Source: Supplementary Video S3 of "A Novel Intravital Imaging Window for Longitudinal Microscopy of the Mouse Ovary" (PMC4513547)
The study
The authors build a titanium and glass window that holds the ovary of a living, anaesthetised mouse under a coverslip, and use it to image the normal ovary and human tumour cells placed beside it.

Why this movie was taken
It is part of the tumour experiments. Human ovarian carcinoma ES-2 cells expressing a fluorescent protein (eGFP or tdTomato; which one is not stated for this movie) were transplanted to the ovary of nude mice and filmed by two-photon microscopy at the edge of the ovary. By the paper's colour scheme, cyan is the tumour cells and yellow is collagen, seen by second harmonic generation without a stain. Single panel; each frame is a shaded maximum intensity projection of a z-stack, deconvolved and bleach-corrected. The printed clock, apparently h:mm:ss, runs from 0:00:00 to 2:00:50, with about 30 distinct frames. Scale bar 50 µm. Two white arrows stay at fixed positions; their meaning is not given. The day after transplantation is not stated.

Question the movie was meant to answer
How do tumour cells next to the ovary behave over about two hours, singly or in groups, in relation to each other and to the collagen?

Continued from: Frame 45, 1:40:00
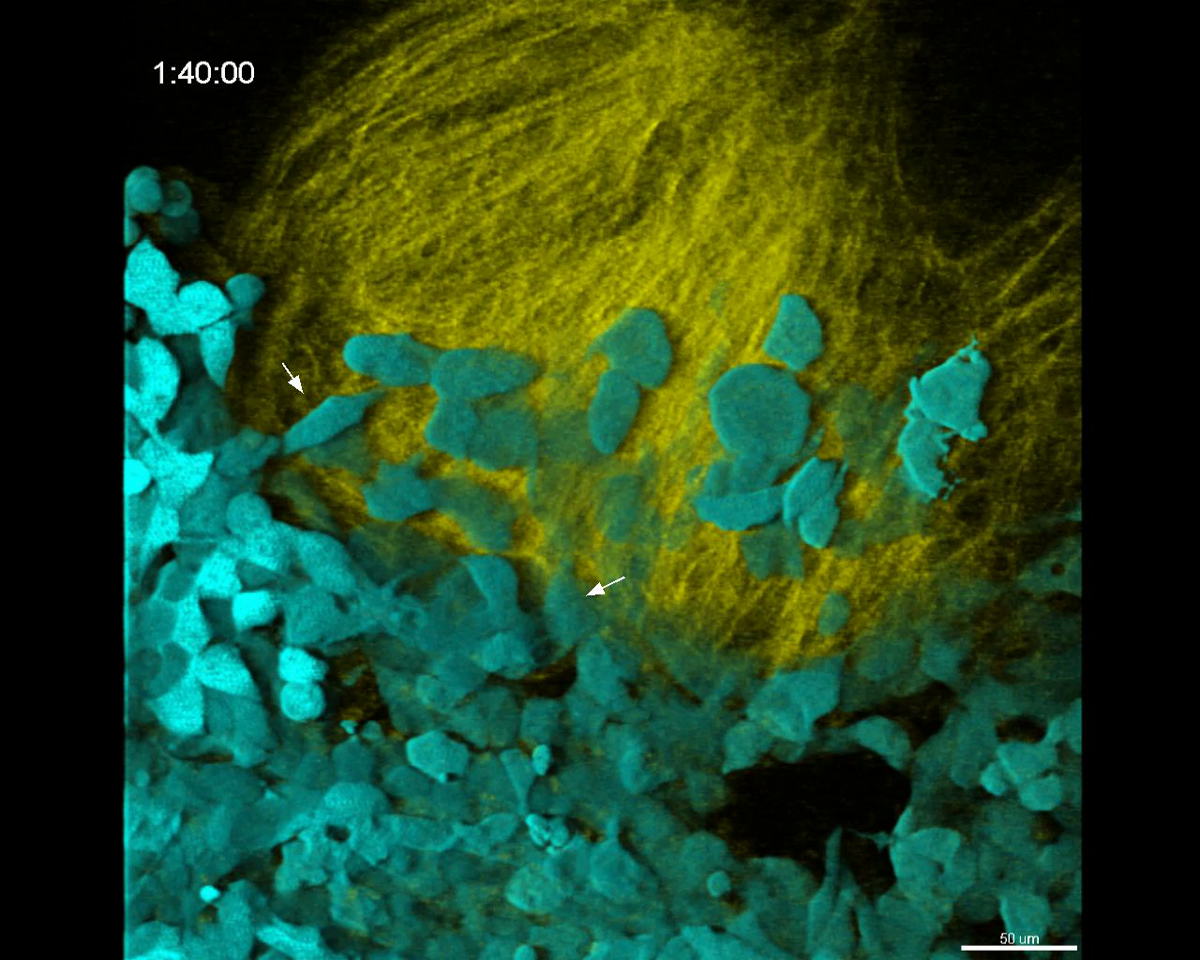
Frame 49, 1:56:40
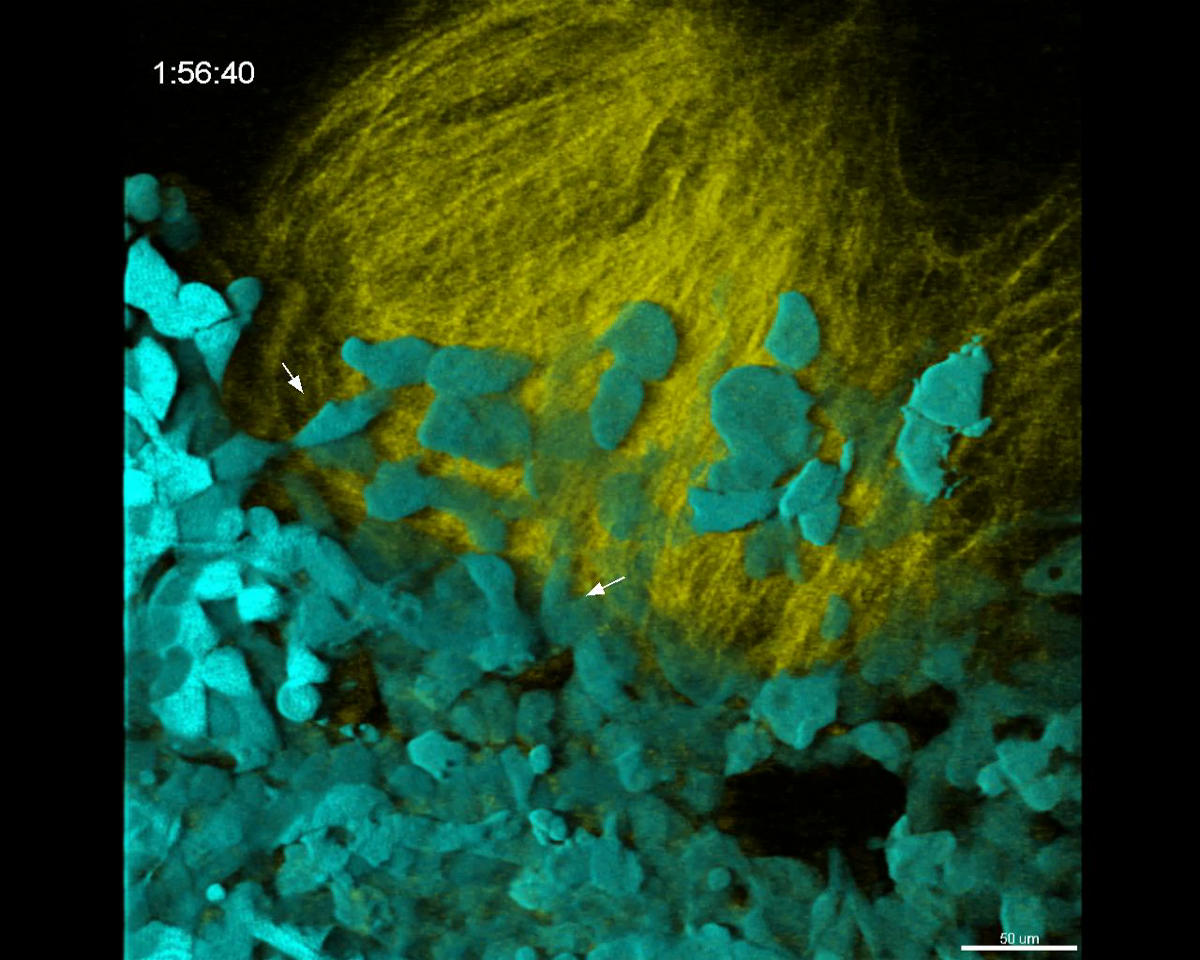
One tumour cell at the colony's margin very probably divides. Just behind the file, the cell that rounded by 0:16:40 and carried a central dark bar until about 1:36 is about 19 µm wide; it broadens by 1:48, becomes two-lobed by 1:52, and ends as two adjoining rounded bodies of similar size. The split runs at right angles to the former bar's spindle axis, along the bar itself, as anaphase and actomyosin furrowing should after metaphase. No chromosome marker was used, and roughly 90 minutes of rounding would be slow, so early rounding may have preceded mitosis. The colony may thus be adding cells even though it barely advances.

The cell beside the upper arrow moves its rear forward by another 4 to 5 µm while its front blunts around 1:48, then re-extends slightly beyond its earlier limit, against the outline of the joined pair. Front and rear therefore work alternately, as in slow crawling. The cell behind smooths from a lump into a wedge pointing at that rear, so I was too firm that it was not following; one pair is still not a stream.

The next file cell loses its short points, as unsuccessful probes would. At the dark gap, the long slender process pulls back by about 9 µm. Over the collagen, the largest body grows more irregular without dividing, further weakening mitotic rounding.

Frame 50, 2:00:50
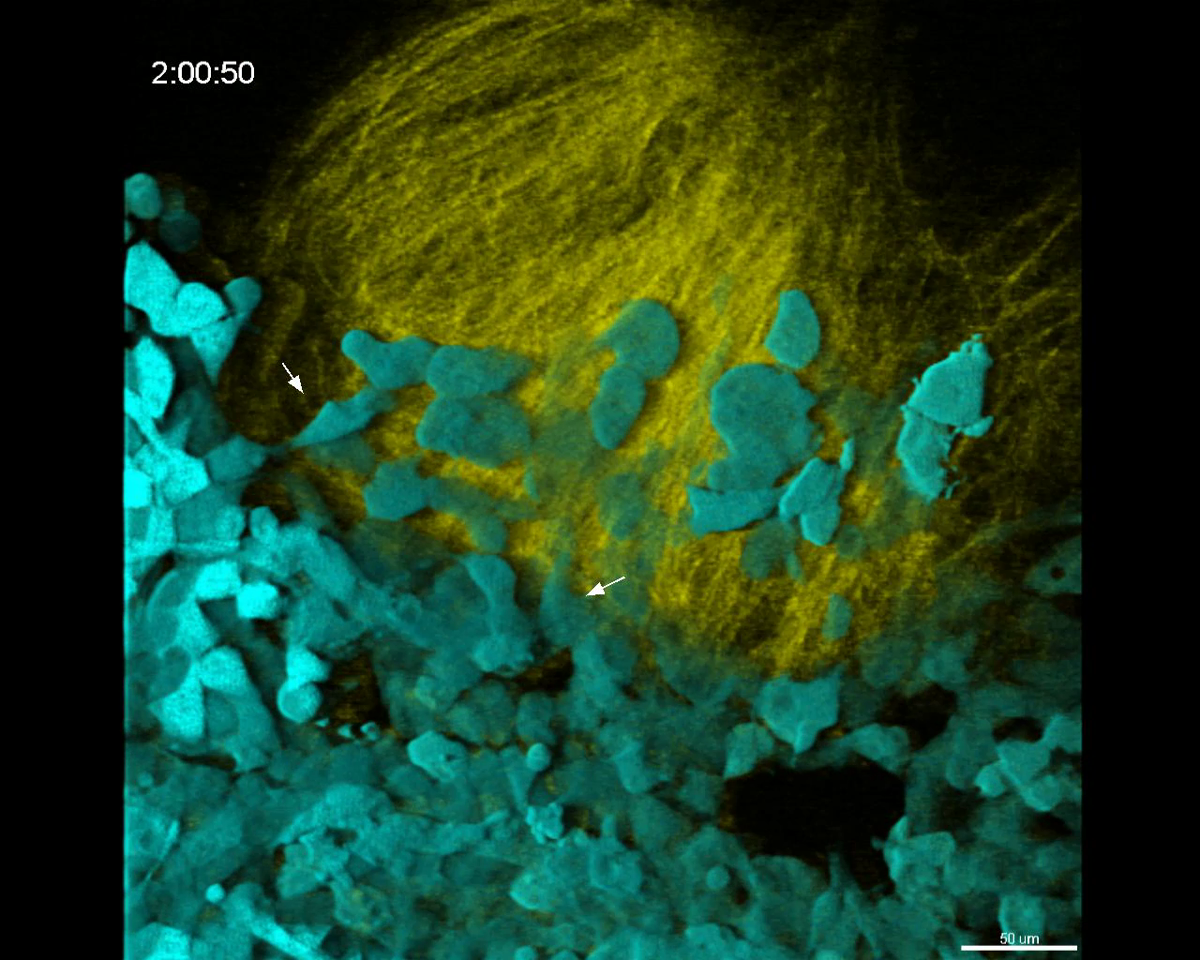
The tumour ends the movie as a stationary colony of individually active cells. In these last four minutes, the cell beside the upper arrow keeps its spindle shape with almost no advance, a pause between crawling steps, with its front still overlapping the outline of the joined pair. The cell behind it rounds its pointed front, leaving only a thin process between them, so I read its wedge too readily as following.

Just behind the file, the two rounded bodies draw clearly apart and stay similar in size, which supports division, though neither has visibly respread. Deeper in the mass, the presumed apoptotic knot changes from a smooth curl to a knobbly cluster. It is the same knot present since the start, still being rearranged, by late blebbing, passive movement or perhaps an unlabelled host cell.

The clusters keep their places beside the colony, but the collagen does not keep its place beneath them. Over two hours its fibres have shifted together by about 13 µm away from the arrowed margin, by tissue sliding, tilt or pulling, which the movie cannot separate. It supports local shape change, slow single-cell crawling and probable division, but not collective streaming or demonstrated collagen invasion.

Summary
ES-2 carcinoma cells at the ovary's edge formed a crowded colony that stayed in place while its cells changed shape individually. The colony's activity fits adhesion, actin-driven protrusion and actomyosin contraction, although none of these was labelled. The cell beside the upper arrow shows this best. It drew out a tip by 0:16:40, gathered in its rear by 0:33:20, shortened to a wedge at 1:06:40, re-extended by 1:23:20, then pulled its rear forward between 1:40:00 and 1:56:40. From 0:50:00 its two ends moved roughly 11–14 µm, but the collagen beneath shifted about 7 µm along the same line, so it gained only some 5–7 µm on the matrix. Its neighbours polarised, branched or retracted out of step. Two cells very probably divided. One furrowed at 0:20:50 and was two by 0:25. The other rounded by 0:16:40, showed a dark, plate-like bar from about 0:58 to 1:36, and split between 1:48 and 1:57 along that bar. Over the collagen, clusters kept their places beside the colony while several cells lengthened, and one joined pair drew back again. The collagen fibres slid together by about 13 µm relative to the arrowed side of the colony, so tissue motion or tilt may account for some apparent cell movement and outline change.

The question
The movie answers this partly. Most tumour cells stayed beside their neighbours and reshaped individually. The cell beside the upper arrow advanced slowly, partly out of step with the cells around it, remained joined to its rear neighbour by a thin process (1:40:00 and 2:00:50), and ended with its front against the outline of the joined pair. The file between the arrows aligned briefly around 0:50:00 but lost that alignment by 1:06:40, so a collective stream is not supported over two hours. The title card calls this invasion into the ovary. Tumour cells did lie over collagen throughout, but two hours showed no consistent following of its bundles, remodelling or entry. The projections cannot settle depth, and the arrows' meaning is unknown.

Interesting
The clusters over the collagen turned from mostly smooth and rounded to more angular, and the ragged cell filled in. Loosely attached cells may have been spreading; I am moderately sure. One body, about 45 µm wide, could be a polyploid giant cell, a type known from ovarian carcinoma (PMC4082869), or a fused-looking group, which I cannot distinguish. Nuclear and membrane reporters with full z-stacks, with and without integrin blockade, would test both ideas.

The presumed apoptotic knot rearranged yet persisted for two hours. Local clearance may be slow, or a phagocyte may already hold it; confidence is low. Annexin V or caspase reporters in mice with labelled macrophages would tell.

The large unlabelled gap stayed open, though it narrowed by roughly a fifth after about 0:42. Slender tumour-cell processes entered it from about 0:40, the longest reaching its furthest near 1:40 before pulling back some 10 µm. It could be a vessel, fluid space or unlabelled host tissue; its persistence is clear, its identity a guess. Intravenous dextran plus a labelled endothelium would reveal a perfused vessel, and a host-wide membrane reporter would reveal host cells.

